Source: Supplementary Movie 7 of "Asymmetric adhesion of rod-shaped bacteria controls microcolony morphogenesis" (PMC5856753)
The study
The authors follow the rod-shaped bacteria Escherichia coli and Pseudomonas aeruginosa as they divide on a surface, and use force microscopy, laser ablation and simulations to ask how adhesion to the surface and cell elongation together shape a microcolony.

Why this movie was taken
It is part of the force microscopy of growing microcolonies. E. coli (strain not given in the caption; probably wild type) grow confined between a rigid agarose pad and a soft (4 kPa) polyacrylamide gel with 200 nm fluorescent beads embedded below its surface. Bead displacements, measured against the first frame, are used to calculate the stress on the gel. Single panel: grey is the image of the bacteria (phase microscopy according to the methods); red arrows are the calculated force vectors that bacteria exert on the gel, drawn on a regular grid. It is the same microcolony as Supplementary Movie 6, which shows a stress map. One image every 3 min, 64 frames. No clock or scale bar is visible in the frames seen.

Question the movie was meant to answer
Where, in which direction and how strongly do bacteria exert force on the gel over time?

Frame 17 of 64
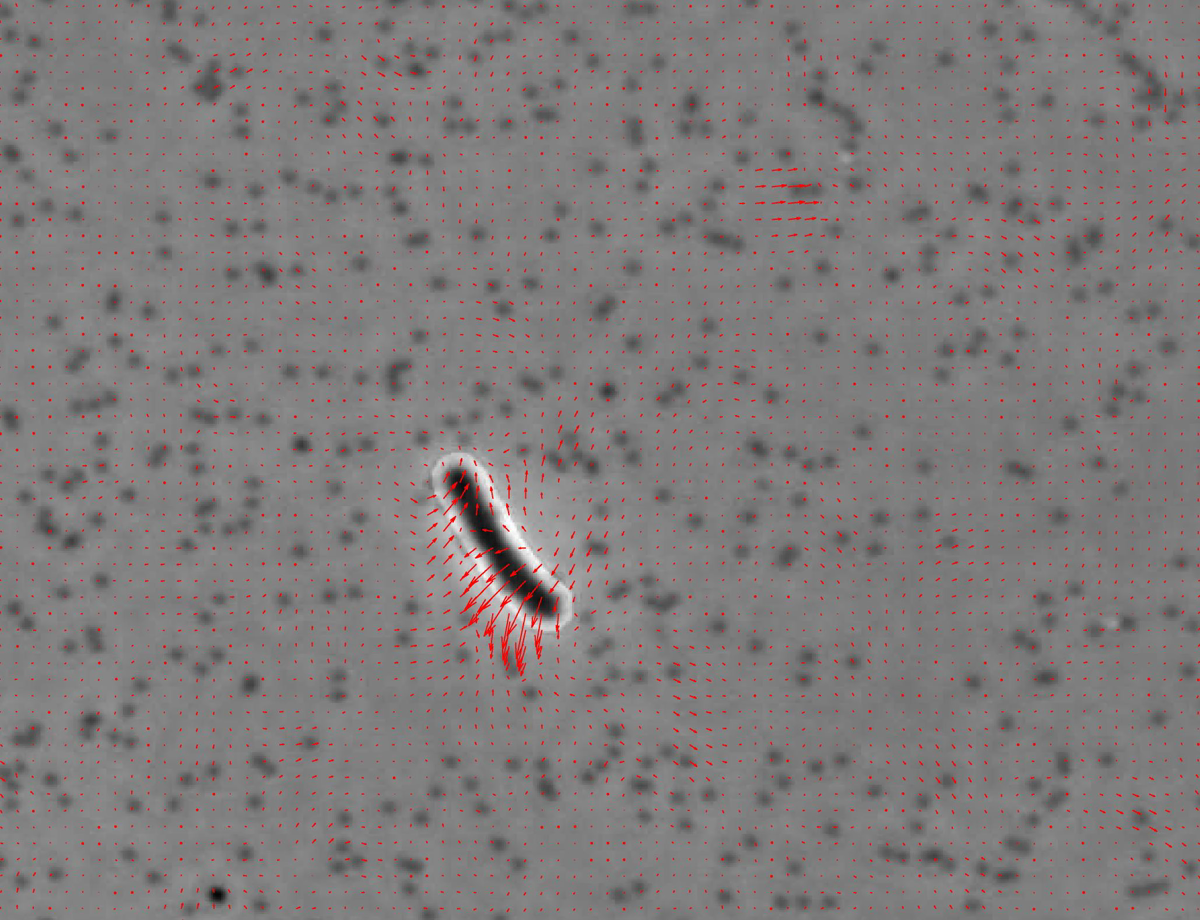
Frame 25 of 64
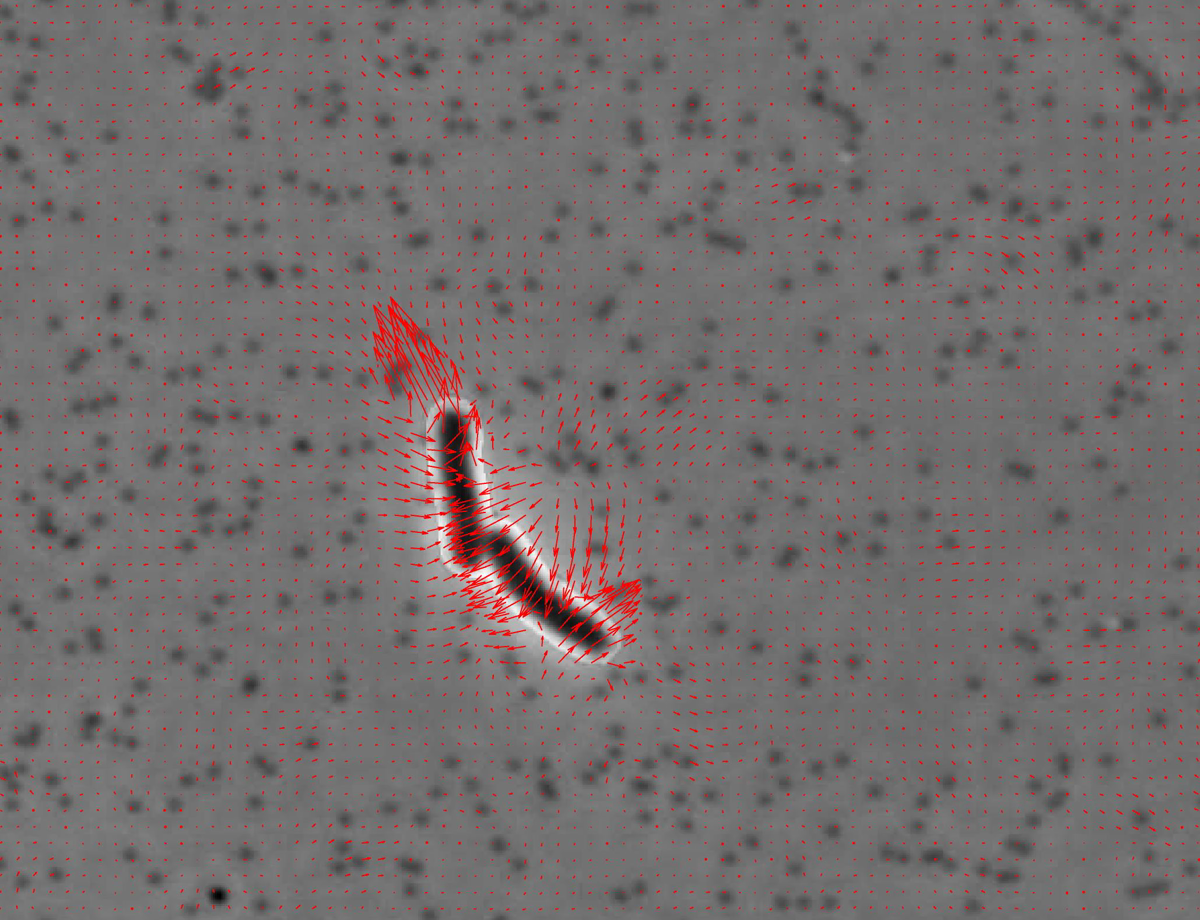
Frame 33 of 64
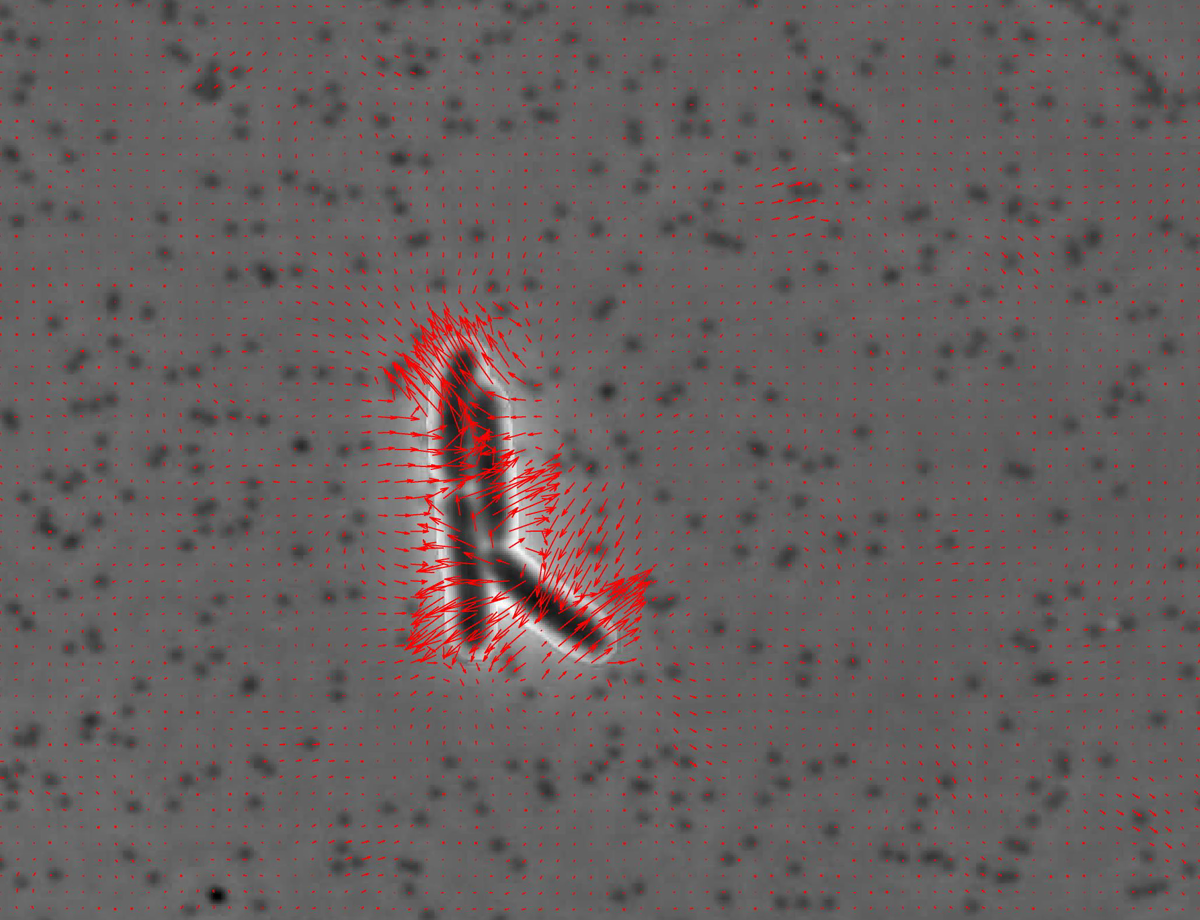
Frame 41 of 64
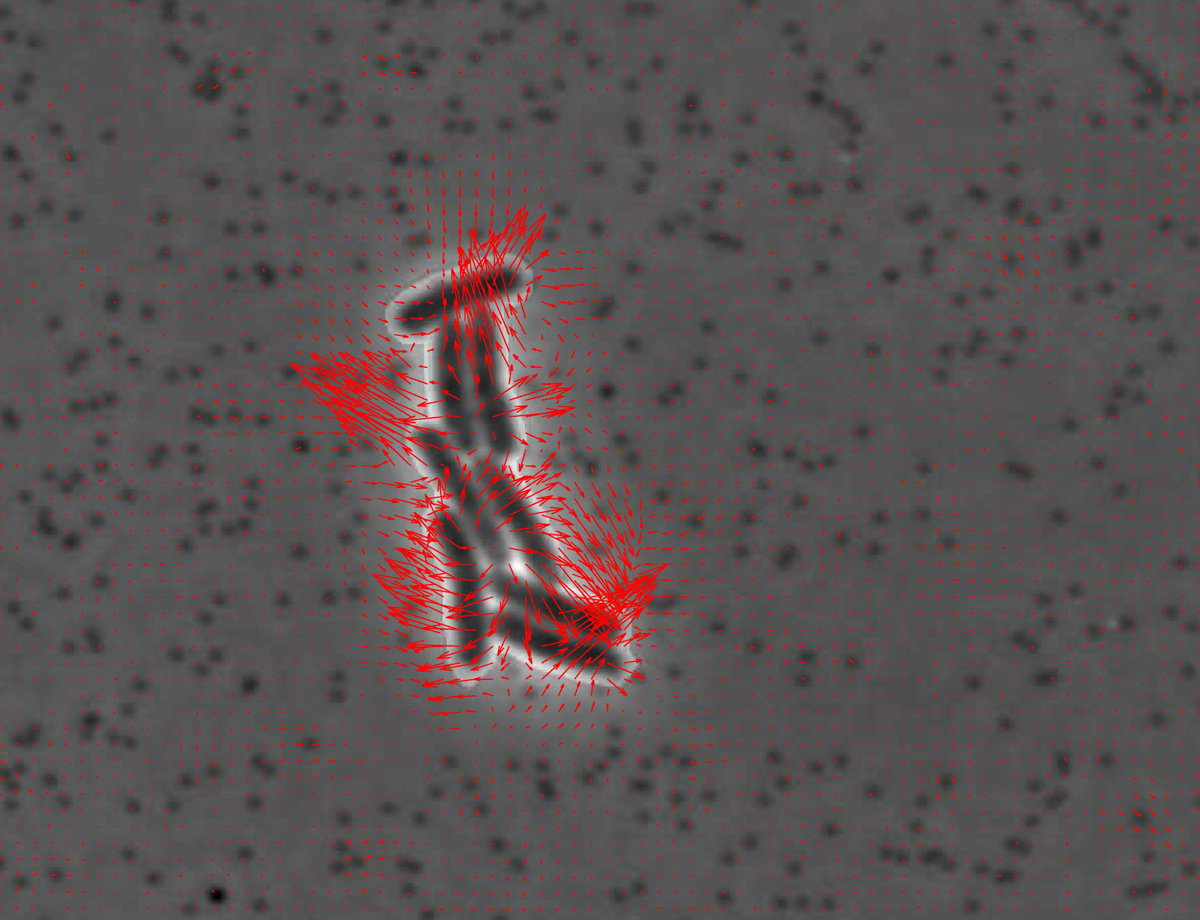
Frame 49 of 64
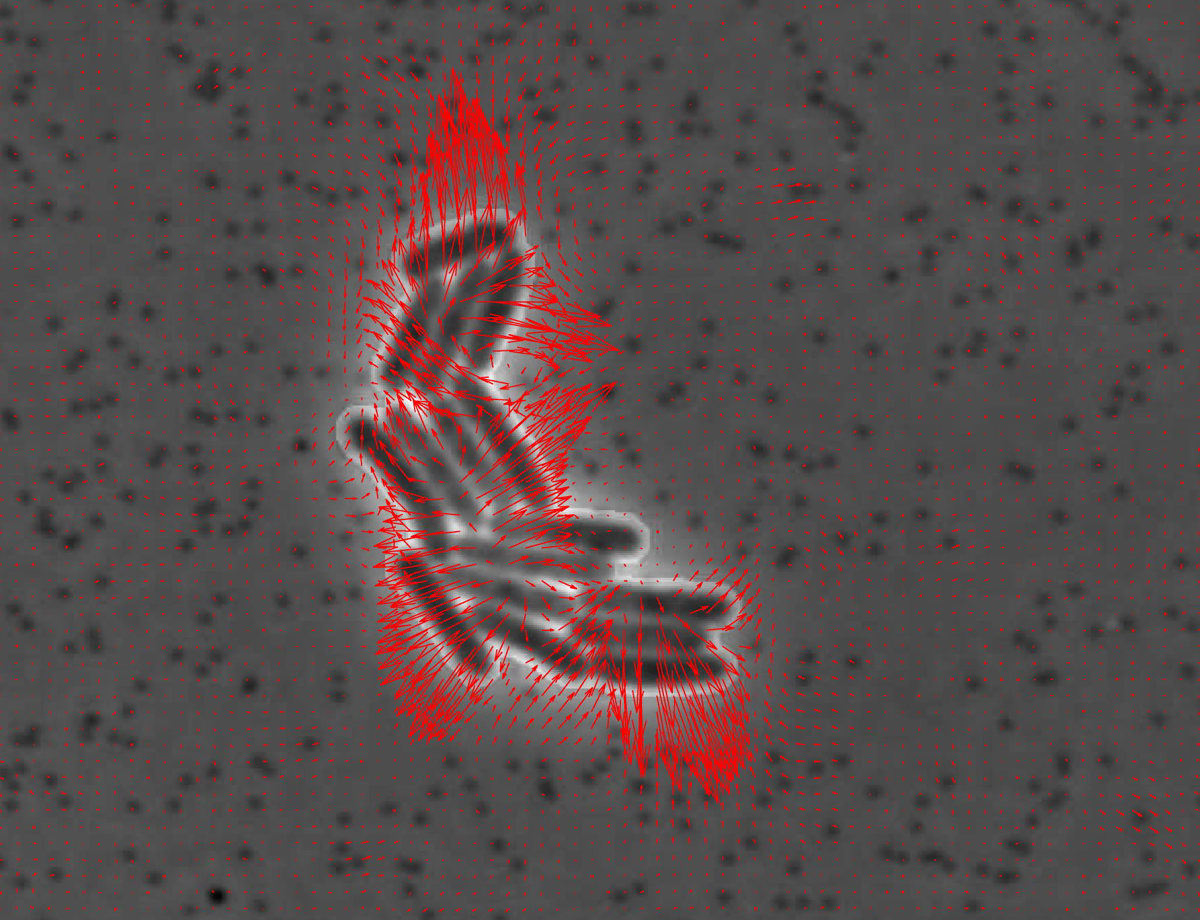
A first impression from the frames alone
Load at a gel-fixed point turns through a large angle while the cell pivots and then slides past. Seen: the strong vectors at this pole point outward almost along the cell at frame 24, lean aside at frames 25-26 and point mostly sideways by frames 28-31. The patch stays near the same gel position while the pole moves past it, and part of it is still there at frame 35. The notes report the fixed position but not the steady turn. Inference: an anchor left behind the pole would be pushed forward first and then dragged sideways as the cell passes, so the turning angle could report the life of a single contact. A bead being displaced or mistracked could give a similar turn.

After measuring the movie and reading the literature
One gel marker swings aside as cell passes
In one E. coli colony the force patch beside a cell tip does turn from forward to sideways, but its strength follows a published track of what is very probably a single marker bead, so the turn cannot be read as the life of a single attachment.

A founder E. coli has just divided. Its upper daughter pivots and pushes its old pole across the soft gel. Beside that pole the force map shows one strong patch. Reading the drawn arrows back into numbers, the patch points up along the cell at frames 23-24 (91-98 deg), swings to 138 deg by frame 26, holds there, and reaches 151-162 deg by frames 31-32. It stays in place while the pole climbs about 1.9 um. So the turn is there, as a quick swing and a plateau, and it runs against the cell's own rotation.

What does the patch measure? Supplementary Fig. 7c plots single-bead displacements over 315 min, the length of this movie at the 5 min per frame on Movie 6's clock. One gold trace jumps at 110-115 min, peaks, dips at 135, rises at 145-150 and dips at 160. Stress in this patch does the same: r = 0.998 over 15 points, lost when the clock is shifted or far from the patch. One bead moved in a simulated reconstruction gives a patch of about this size and perfect alignment. I infer, for this one patch in one colony, that it is one bead's track spread by interpolation. That meets the reader's own refutation condition, and the patch stays put because its marker does. Cautions: the figure does not name its colony, the bead was not found in phase, and a second, shorter trace matched widely separated places, so correlation alone is weak evidence.

Does the turn show a tether dragged by the passing cell? The early forward load, falling when the pole steps at frames 25-26, fits the load-and-release cycle of Fig. 3e. The later sideways part does not fit drag well: the force is 53-88 deg off the pole's step in 8 of 8 frames, and the gel goes left while the pole steps right in 7 of 8. Whether it points truly away from the pole depends on the bead's position, 9 of 9 frames from the patch centre but 0 of 9 from one visible dot. A side push or indentation by the cell body is the likelier cause, and is untested. A second patch seems to turn in mirror image, but on few, selected arrows.

The paper reports load, release and bead magnitude; in what I read it says nothing on direction over time. Poor reconstruction near 0.4 bead per um2 is known from synthetic tests. Raw bead tracks and vertical displacements would decide.

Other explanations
1. Tether dragged along by the passing cell (the reader's inference). For: forward onset near the cell axis; drop with a 0.31 um pole step, as in Fig. 3e. Against: the force is 53-88 deg off the pole's step in 8 of 8 frames (25-32), and the gel goes left while the pole steps right in 7 of 8. The stronger sign argument depends on where the bead sits: seen from the trace/stress peak or arrow centroid the force is more than 90 deg from the pole in 9 of 9 frames, from visible dot (420,437) in 4 of 9, from dot (450,420) in 0 of 9 (37-86 deg). So "opposite to the pole" is not established; "not aligned with the pole after frame 25" holds for those left-hand origins (at least 64 deg). Late phase 0.2; early forward load alone 0.6.
2. Mistracked bead. For: fast 3.4 px jump; the visible cluster at the patch edge moves under about 0.3 Movie-6 px in frames 24-28, in a phase measurement with no positive control. Against: smooth 15-frame course. 0.15.
3. Normal indentation read as traction by 2D FTTC. For: beads under a pressed cell can move outward. Against: flank arrows at y 420-480 point inward; the reviewer reply reports no furrows, but on agarose-glass. About 0.3, part of the 0.45 above.
4. Two overlapping patches. Upper and lower halves turn together within about 10 deg in most of frames 23-31. 0.08.

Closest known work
PMC5856753 (source, opened): same data; reports pole load then release and bead displacement magnitude. Left over: direction over time, and that one patch follows one bead.
PMC10719052 (opened), nearest on method: synthetic tests show poor traction reconstruction at low bead density, including 0.4 bead/um2, close to the 0.41 dots/um2 here, with ridge regression smearing force across the cell boundary. It concerns eukaryotic cells and does not describe a turning vector.
PMC5325618 (abstract only): analysis factors bias traction magnitude.
PMC4208374 (abstract only): mechanical forces in E. coli microcolonies; no direction in the abstract.
Searches found nothing on traction turning at a bacterial contact.

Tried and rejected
Phase dots as independent markers: far-field noise 0.13-0.2 px, but near the halo neighbouring dots appear to move in opposite directions, so only a weak upper limit for one cluster was kept. Identifying the bead: no visible dot reproduces the arrow centroid; simulated points at (425-440, 385-395) fit best, where no dot is seen; dot (450,420) remains possible. Box average of patch B was incoherent; the outward-only version is selective. My earlier argument that the gel always moves away from the pole was narrowed after testing other bead positions. Matching patch B to a second bead trace failed: not location-specific, and the site at (540,455) is below the stress threshold.

